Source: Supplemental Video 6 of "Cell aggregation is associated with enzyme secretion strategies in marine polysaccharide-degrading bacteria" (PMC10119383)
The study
The authors grow marine Vibrionaceae strains that differ in how much alginate lyase (the enzyme that breaks down the algal polysaccharide alginate) they secrete, and use batch cultures, microfluidics with single-cell tracking, and modelling to ask how secretion relates to the growth and spatial behaviour of cells.

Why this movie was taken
It is one of six matching movies, one per strain (two strains from each of three species). It shows Vibrio sp. F13 strain 9ZC77 in one representative microfluidic chamber fed with 0.1% alginate as sole carbon source, at 25 °C. The chamber is 0.56 µm high, so cells grow as a monolayer; medium diffuses in from a lateral flow channel, and cells can leave the chamber. The frames show computer segmentation of phase-contrast images, not fluorescence: each coloured shape is a segmented cell on black, and cells tracked back through divisions to the same founder share a colour. Single panel; one image every 8 min, printed clock 00:00 to 23:52 h. Scale bar 10 µm.

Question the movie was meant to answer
How do the number and spatial arrangement of cells and their lineages change over time on alginate?

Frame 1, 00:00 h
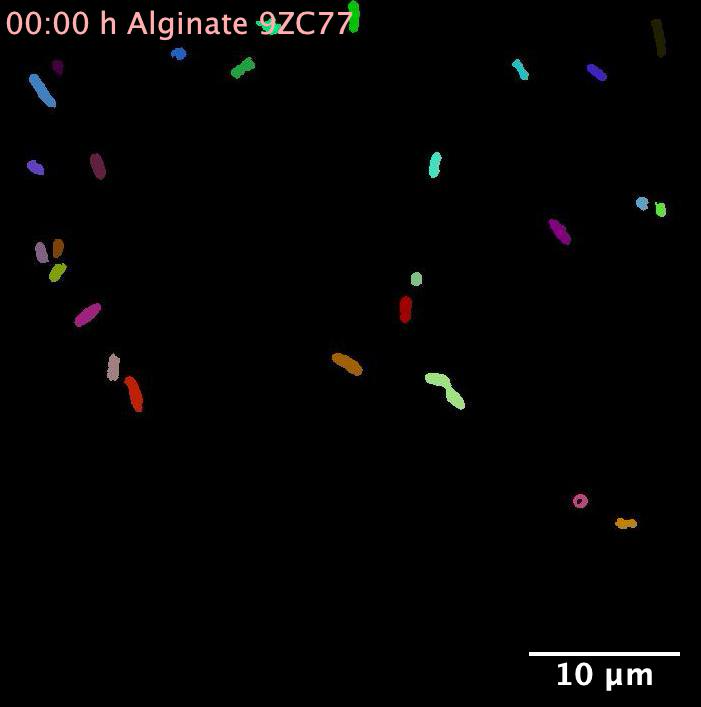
Vibrio cells of strain 9ZC77 are starting here as sparse, mostly separate founders that must digest their food outside the cell before they can grow. Alginate is a polymer of mannuronate and guluronate too large to be taken up directly. In vibrios generally, secreted or surface-bound lyases cut it into oligomers, which cells import through the outer membrane and break down further for carbon and energy. Enzyme and oligomers that diffuse away can feed neighbours or be lost to the flow channel, so a cell's yield may depend on how much lyase its strain releases and how close other cells are. The movie tests this by following which founders divide, and whether their descendants stay together or leave.

About 27 segmented objects, each its own lineage, are scattered over a field roughly 46 µm wide, with the lower part nearly empty. Most are rods 1.5–2.5 µm long. A few lie within a cell length of each other, but there are no clonal clusters yet. One longer, bent cell narrows in the middle, suggesting a late division, although two touching cells could be segmented as one. The roundest objects, including a ring, may be small starved cells or debris. A single frame cannot show who is growing, and lyase itself is not visible.

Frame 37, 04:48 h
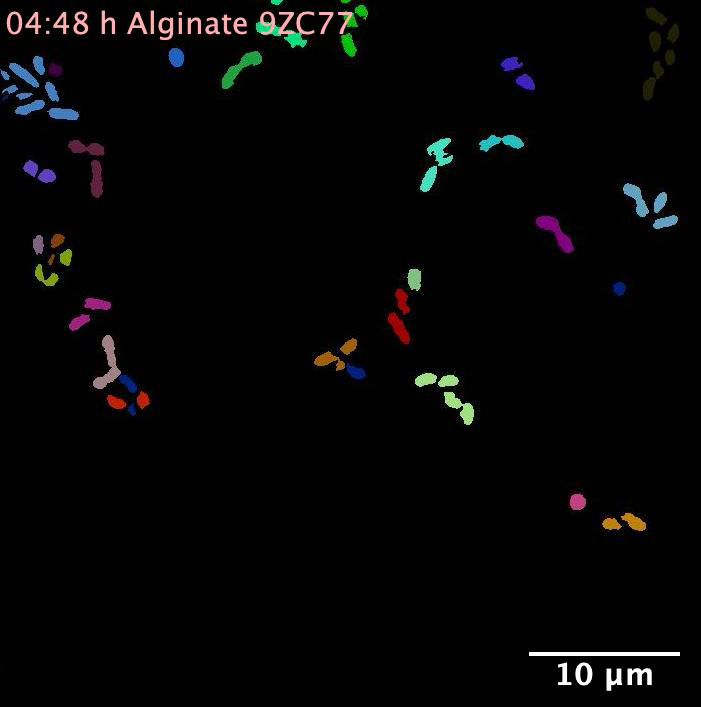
The founders are now growing on alginate, so this strain can digest enough polymer even at low density. The roughly 27 objects have become about 60, close to one doubling in 4.8 h, but very unevenly. The upper-left lineage went from one rod to about eight cells, or three rounds of division, and the upper-right one reached about six. Many founders divided only once or twice; one merely elongated and pinched at mid-cell, and a few round objects never divided. Unequal lag, lyase induction or local oligomer supply could explain this spread.

Daughters mostly remain beside their sisters, forming small clonal groups, while the lower chamber stays nearly empty, so growth so far involves little dispersal. One upper-right founder seems to relocate about 5 µm, although a newcomer could have inherited its label. The bent founder's two halves later divided separately, supporting the late-division reading.

Lineage identity is imperfect: two adjacent right-hand founders later share one label, and one recurring label marks cells at unrelated sites, probably unassigned ones.

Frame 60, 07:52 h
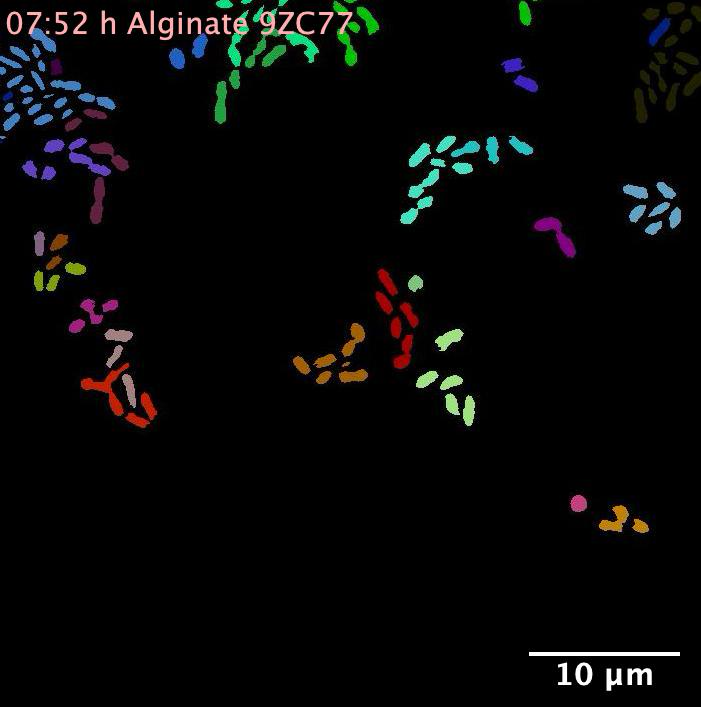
The population is now growing faster: roughly 60 cells have become about 120, close to a doubling in 3.1 h where the previous one took 4.8 h. Most founders have probably induced their alginate-degrading enzymes and uptake by now. The upper-left clone roughly tripled, to about 25 cells, and several central clones about doubled. Pooled oligomers could favour the crowded clones, but intrinsically fast founders would look the same, and some isolated groups also grew. In contrast, the pinched right-hand cell never separated and an upper pair stayed at two, so growth remains heterogeneous.

Repeated division pushes clones outward as loose groups whose edges now meet their neighbours, while the lower chamber stays nearly empty. Movement is limited. A cell appeared about 3 µm from a four-cell clone whose members all stayed in place, so it may be a relocated daughter or an immigrant. One slow central founder constricted, then left a single round cell; its sister may have departed, or segmentation missed it.

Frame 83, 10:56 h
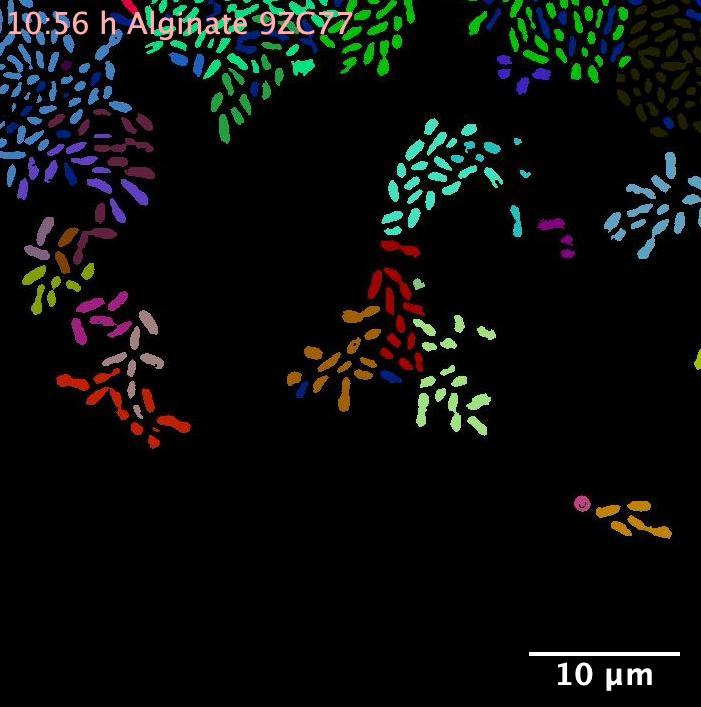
Cells now divide faster than they enlarge. Their number rises from about 120 to over 300, but total cell area only about doubles, so the mean cell is roughly a quarter smaller, although tight packing can also trim outlines. Part of the gain is expansion into view: the dense upper-right clone went from a single edge cell to several dozen, too many for division alone, so its relatives were probably pushed in from above. Clones inside the field give a fairer rate. Most doubled or nearly tripled in number (the right-hand clone from 6 to about 15), implying doublings of roughly 2–3 h, but their area grew more slowly. Shared oligomers may help crowded groups, but the isolated lower-right clone also gained cells.

Growth and decline coexist within short distances. At the central clone's outer end, two cells shrank to specks while neighbours kept dividing, suggesting lysis or starvation, though segmentation may exaggerate it. A constricted pair left the same end at 09:28, settled about 4 µm away by 09:52 and later thinned, so whole dividing cells can relocate.

The pinched right-hand cell broke up from its far end: a small piece separated by 09:20, and the halves parted by 09:52. Its two small pieces have not grown. Clones now abut and slightly interleave, yet the lower chamber remains almost uncolonised.

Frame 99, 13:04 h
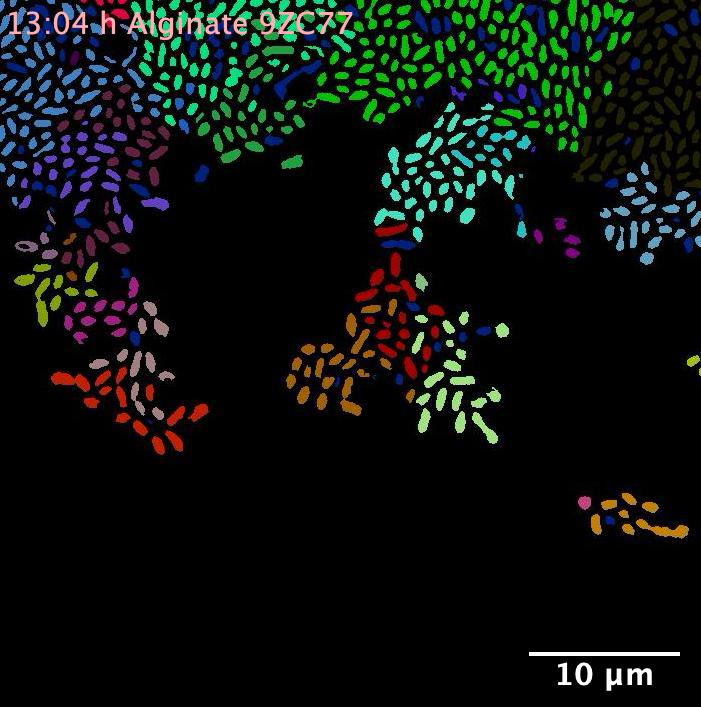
The population is closing into a continuous monolayer along the upper chamber, as separate clones divide and push into one another, but division is now outrunning growth. Cell number nearly doubled, from over 300 to roughly 590, while total cell area rose only about 1.4-fold, so typical cells have shrunk by more than a quarter. Reductive division as carbon per cell falls would fit, though packing can also trim cell outlines. Cells near the upper edge moved inward at about 0.6–0.8 µm/h, so relatives were indeed being pushed in from above.

Inside the field, the central crescent clone rose from about 27 to 50 cells and met the advancing sheet. The brown and lower-left clones each gained about two thirds, while the pale central clone gained about 40%. Lineage labels are missing for some descendants, so counts are approximate.

Crowding does not yet stop division, consistent with pooled oligomers, but the small isolated lower-right clone also grew, from about five to nine, so proximity is not essential.

The elongated purple cell finally divided, while its small round relatives barely changed. A lone cell settled in the empty lower chamber at 11:44, stayed about 48 min, shifted 1 µm and disappeared by 12:40, probably swimming or drifting off. Cells can thus reach that space without founding a clone.

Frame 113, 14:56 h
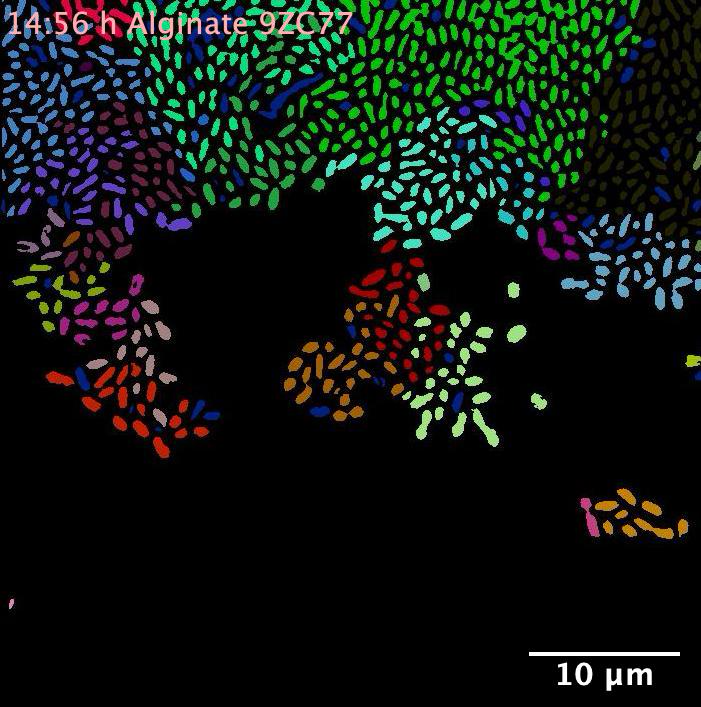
Growth has now slowed across the chamber, in the sheet and in the looser clones alike. Cell number rose from roughly 590 to 720, a doubling time near 6 h where the previous interval took about 2.4 h. The central crescent clone gained about a quarter, but so did the brown and red clones, and the pale-green and lower-left ones gained at least a third. The clones that barely grew were the crowded ones along the upper left and the small isolated lower-right clone. Lack of room therefore does not explain the slowdown. Competition for alginate or oligomers is plausible: in related vibrios growth first rises with local density, then falls (PMC11493405). Nothing here reports nutrients directly.

Division still drives expansion. The sheet's right side advanced about 3 µm into open space, carrying the pale-blue clone bodily with it, and the gap between crescent and sheet closed.

Departure is visible in the pale-green clone: after about 14:16, rounded edge cells separated within single 8-min steps, one ending almost 3 µm farther out, perhaps by weakened adhesion, drift or swimming.

The small purple cells, long unchanged, now number five or six instead of four. Beside the isolated clone, the round founder has not grown; its label has merely spread to a touching rod.

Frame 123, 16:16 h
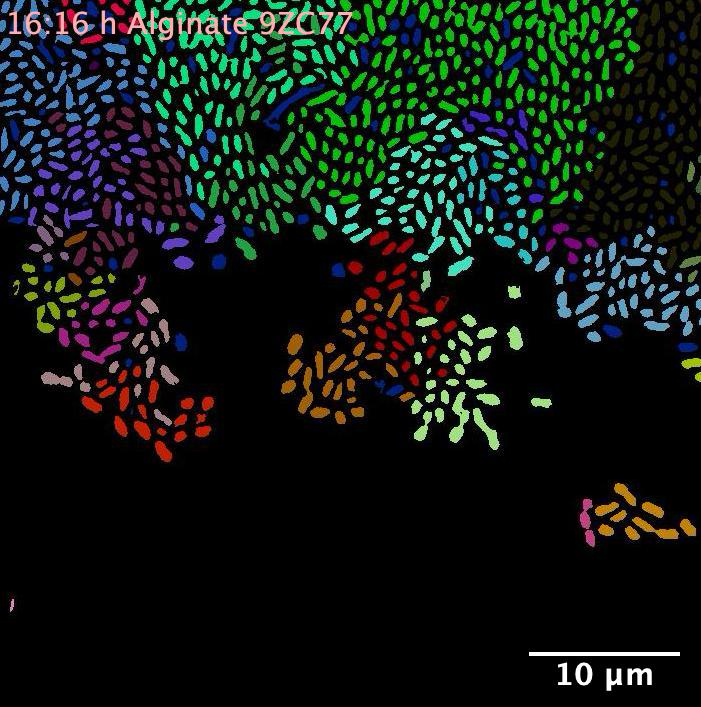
The dense sheet keeps expanding outward even though growth has slowed. Its leading cells in the crescent and pale-blue clones moved about 2 µm into open space in 80 min, and the crescent's edge cells now nearly touch the red clone. Cells at the upper edge hardly move, about 0.2 µm/h, while those 8–16 µm farther out move at about 0.75 µm/h. The push therefore comes mostly from division inside the field now, no longer from relatives entering from above, and clones shift together with their boundaries largely intact.

Net doubling time is now roughly 7–9 h. The brown, pale-green and red-orange clones barely changed in number, but the crescent gained only about a tenth, while the magenta and mauve clones near the red-orange one gained a fifth or more. Growth is thus patchy and does not simply separate sheet from outliers, so local crowding alone does not predict it.

The detached pale-green cells stayed within about 1 µm of where they settled and did not divide. Beside the isolated lower-right clone, the rod carrying the pink label elongated and divided by 16:16, while the round founder above it did not grow. An unassigned cell that appeared in the gap at about 15:28 crossed roughly 4 µm in steps and came to rest beside the mauve clone, so some movement between groups continues.

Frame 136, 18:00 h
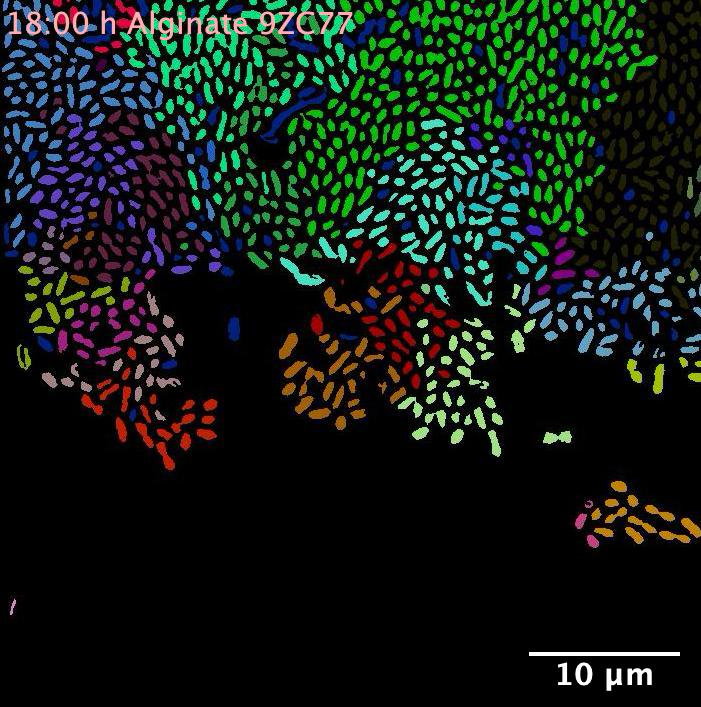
The crescent clone and its neighbours are closing into one connected sheet, while net growth slows further, to a doubling time of roughly 10–13 h. Over 104 min, division pushed the crescent another 1–2 µm outward, so its edge now abuts and interleaves with the red clone. A round red edge cell shifted about 4 µm outward without visibly dividing, so it was probably pushed or drifted rather than carried by its own growth.

The isolated lower-right clone went from about 10 to 14 cells, mostly shorter, as expected after a round of division, and the pale-green clone rose from about 29 to 38. Intermittent or partly synchronous division could explain their earlier pause. This growth well away from the sheet weakens the idea that only pooled oligomers sustain division, although oligomers may still travel that far.

The detached pale-green cells are not inert: those nearest the pale-blue clone became about four, and the outermost drifted 2–3 µm, lengthened and now pinches at mid-cell. The two daughters of the pink-labelled rod have moved apart, while the round founder beside them faded to a small ring, so it was probably dead or inert all along. A lineage entering from the right edge has reached about six cells, some already loose from the sheet.

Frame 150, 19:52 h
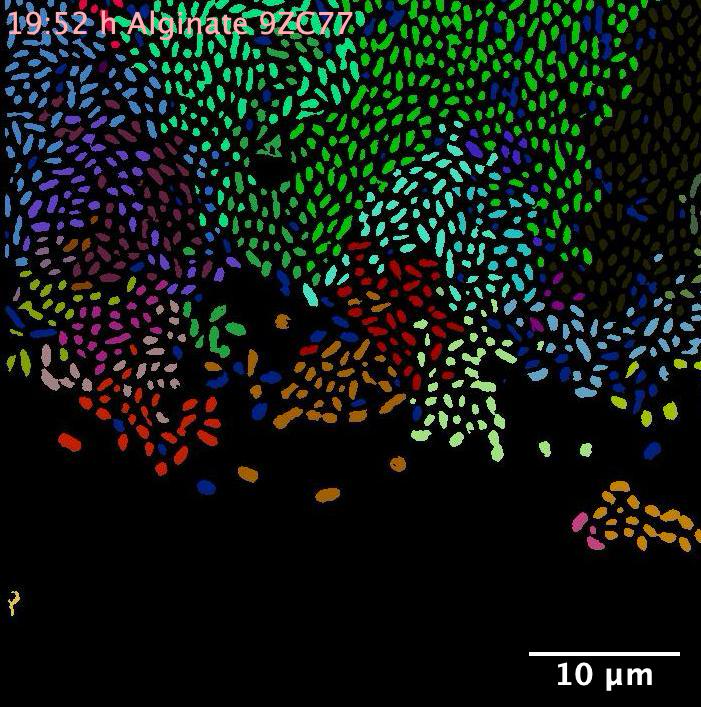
Cells are now leaving their clones singly, and growth at the colony edge is turning partly into dispersal. From about 18:16, a dark-green cell moved off the sheet's edge, and by 18:40 one stood in the gap beside the brown clone; cells there now lie 5–6 µm from the parent clone's edge. One cell became about six, through further arrivals, division or both. Late in the interval, brown-labelled cells and one red-orange cell appeared 1–5 µm beyond the outlying clones, separated by bare space. Pushing alone would not leave such gaps, so weakened attachment followed by swimming or drift is more likely, though labels could be wrong after a jump.

Detached cells are plumper, near 0.9 µm² against about 0.4 µm² for those packed in the sheet. Packed cells had already become small by 13:04, but over this interval number rose another 13–16% while total cell area hardly changed. Crowded cells may be dividing without gaining mass as carbon runs short, but segmentation could exaggerate this.

The pinched pale-green cell divided by 18:24, and its daughters now sit almost 3 µm apart.

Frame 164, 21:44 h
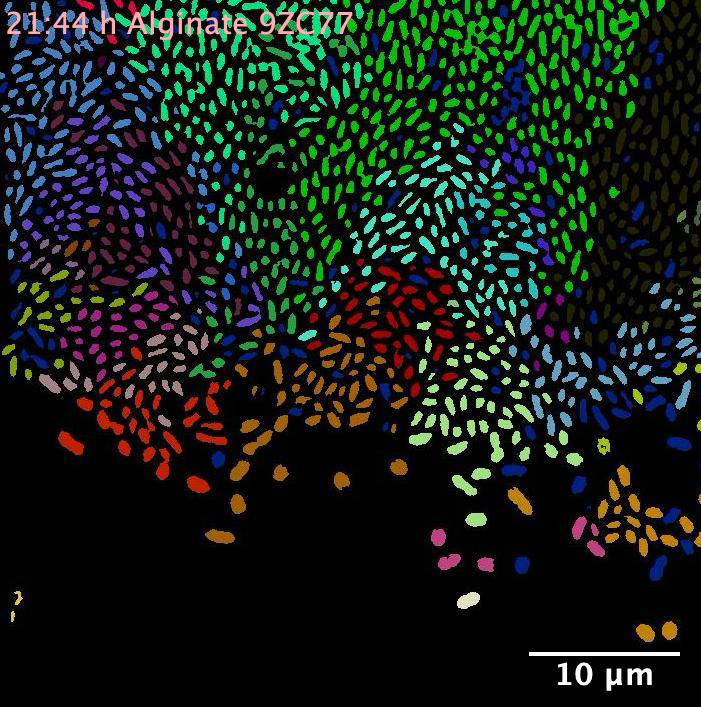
Dispersed cells are now settling and dividing in the open chamber instead of only passing through. A pink-labelled cell appeared about 3 µm from its group at 20:32, and a pinched one lay roughly 7 µm away by 20:48. Two, then three or four stood there later, while the parent group stayed at three. Below the isolated clone, one long cell at 21:28 pinched and became two rounder ones by 21:44, most likely by division. Labels could be wrong after such jumps, and more arrivals may add to the counts. Not every detached cell divides: one round brown cell has barely moved or changed.

Net growth has shifted to parts of the rim. The total rose by only about 5%, and the crowded upper clones held nearly constant, but the brown clone rose from about 46 to 58 cells, the pale-green from about 43 to 56 and the isolated one from 17 to 22. The gap beside the brown clone closed, and the pale-green clone absorbed its stragglers and met the pale-blue clone. The sheet's front still crept outward about 1 µm, at about 0.5 µm/h as in the previous interval, so its cells still push a little. Rim cells may have better access to fresh alginate, while those deeper in compete for it.

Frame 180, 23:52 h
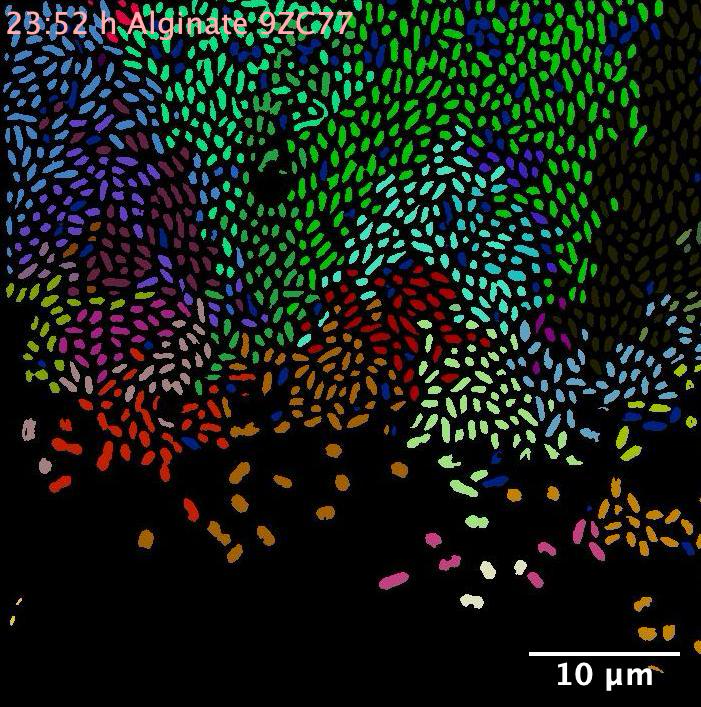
The sheet has almost stopped expanding, and loose cells at its rim now make most of the visible change. The crescent, red and pale-green clones held nearly the same positions, boundaries and numbers for two hours, and outward creep fell from about 0.5 to at most 0.2 µm/h. Alginate depletion behind many consumers is plausible, but cells leaving the rim could hide some growth.

Detached cells do divide. The long orange cell beside the pale-green clone pinched, then split into two round cells, about 2.5 µm apart by 22:48. A mauve-labelled cell that appeared outside the left edge lengthened and became two by 23:12. Brown-labelled detached cells rose from about six to eleven, through division, arrivals or both, yet several sat still without dividing. One pink-labelled cell shifted about 2.5 µm outward around 22:30, then stayed.

The white-labelled trio is not a new family: two members are stationary cells that were relabelled, so lineage counts among dispersed cells are insecure. By day's end, packed clonal patches coexist with a sparse, partly dividing fringe.

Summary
Strain 9ZC77 has to cut alginate outside the cell and import the oligomers before it can grow, so growth may depend on enzyme release and on neighbours. About 27 scattered founders became roughly 60 cells by 04:48 and 120 by 07:52, with doublings quickening from about 5 to 3 h, probably as enzymes and uptake were induced. Founders succeeded very unequally. Daughters stayed beside their sisters, so division built clonal groups that pushed outward. Number reached over 300 by 10:56 and about 590 by 13:04, helped by relatives pushed in from beyond the field, but total cell area rose more slowly, so cells became smaller. Net growth then slowed in sheet and outlying clones alike: about 720 cells at 14:56, 900 at 18:00 and 1,100 at 23:52, perhaps because alginate or oligomers ran short. The merged sheet kept creeping outward, typically at 0.5–0.8 µm/h, and nearly stopped only after 21:44. From about 18:16, cells separated from rim clones; some settled and divided in the open chamber, and others sat still. By 23:52, a packed mosaic of clones coexisted with a sparse fringe.

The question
Partly answered. Cell number rises about fortyfold, fastest before 13:04, and the arrangement passes from scattered founders (00:00), through separate clonal groups (10:56), to a contiguous patchwork (14:56, 19:52) with a dispersed fringe (23:52). Lineages stay largely as coherent patches with limited interleaving, but their sizes diverge: by 13:04 the crescent clone held about 50 cells while some founders left only a few. Exact growth rates and late lineage counts are uncertain, because cells enter and leave the field and labels are lost or reassigned. One chamber of one strain, with lyase and oligomers unseen, cannot show whether secretion causes the clustering or dispersal; that needs the matching strains.

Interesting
1. Packed cells (about 0.4 µm², 1.0 µm long) are much smaller than the founders or detached rim cells (about 0.9–1.0 µm²), and most of the shrinkage came between 07:52 and 13:04, before expansion stopped. Crowded cells may undergo reductive division as carbon per cell falls, while rim cells are better fed. I am moderately sure of the difference, since packing can trim outlines, less of the cause. The matching strain 9ZC13 shows the same contrast. Measure single-cell elongation against depth in the sheet, then raise alginate or supply oligomers.

2. Detachment becomes common only after about 18:16, first at the rim. Starvation is one possible trigger; another is accumulating digestion products, which make the related Vibrio cyclitrophicus motile and disperse its groups (PMC11493405). I am fairly sure of the timing but not of the mechanism. Compare flagellar mutants and a motility reporter, and switch alginate or oligomer supply mid-run.

3. An elongated, later branched, unassigned structure about 5 µm long lies inside the sheet from about 13:04, and a cell-free void about 2 µm across is clear at its outer end from about 16:16. The void moved about 3 µm outward by 23:52, so it is probably not a fixed chamber defect. It could be lysed cells, extracellular material or debris. Confidence is low, since segmentation may simply miss cells there. Check the raw phase images, then stain for dead cells and matrix.

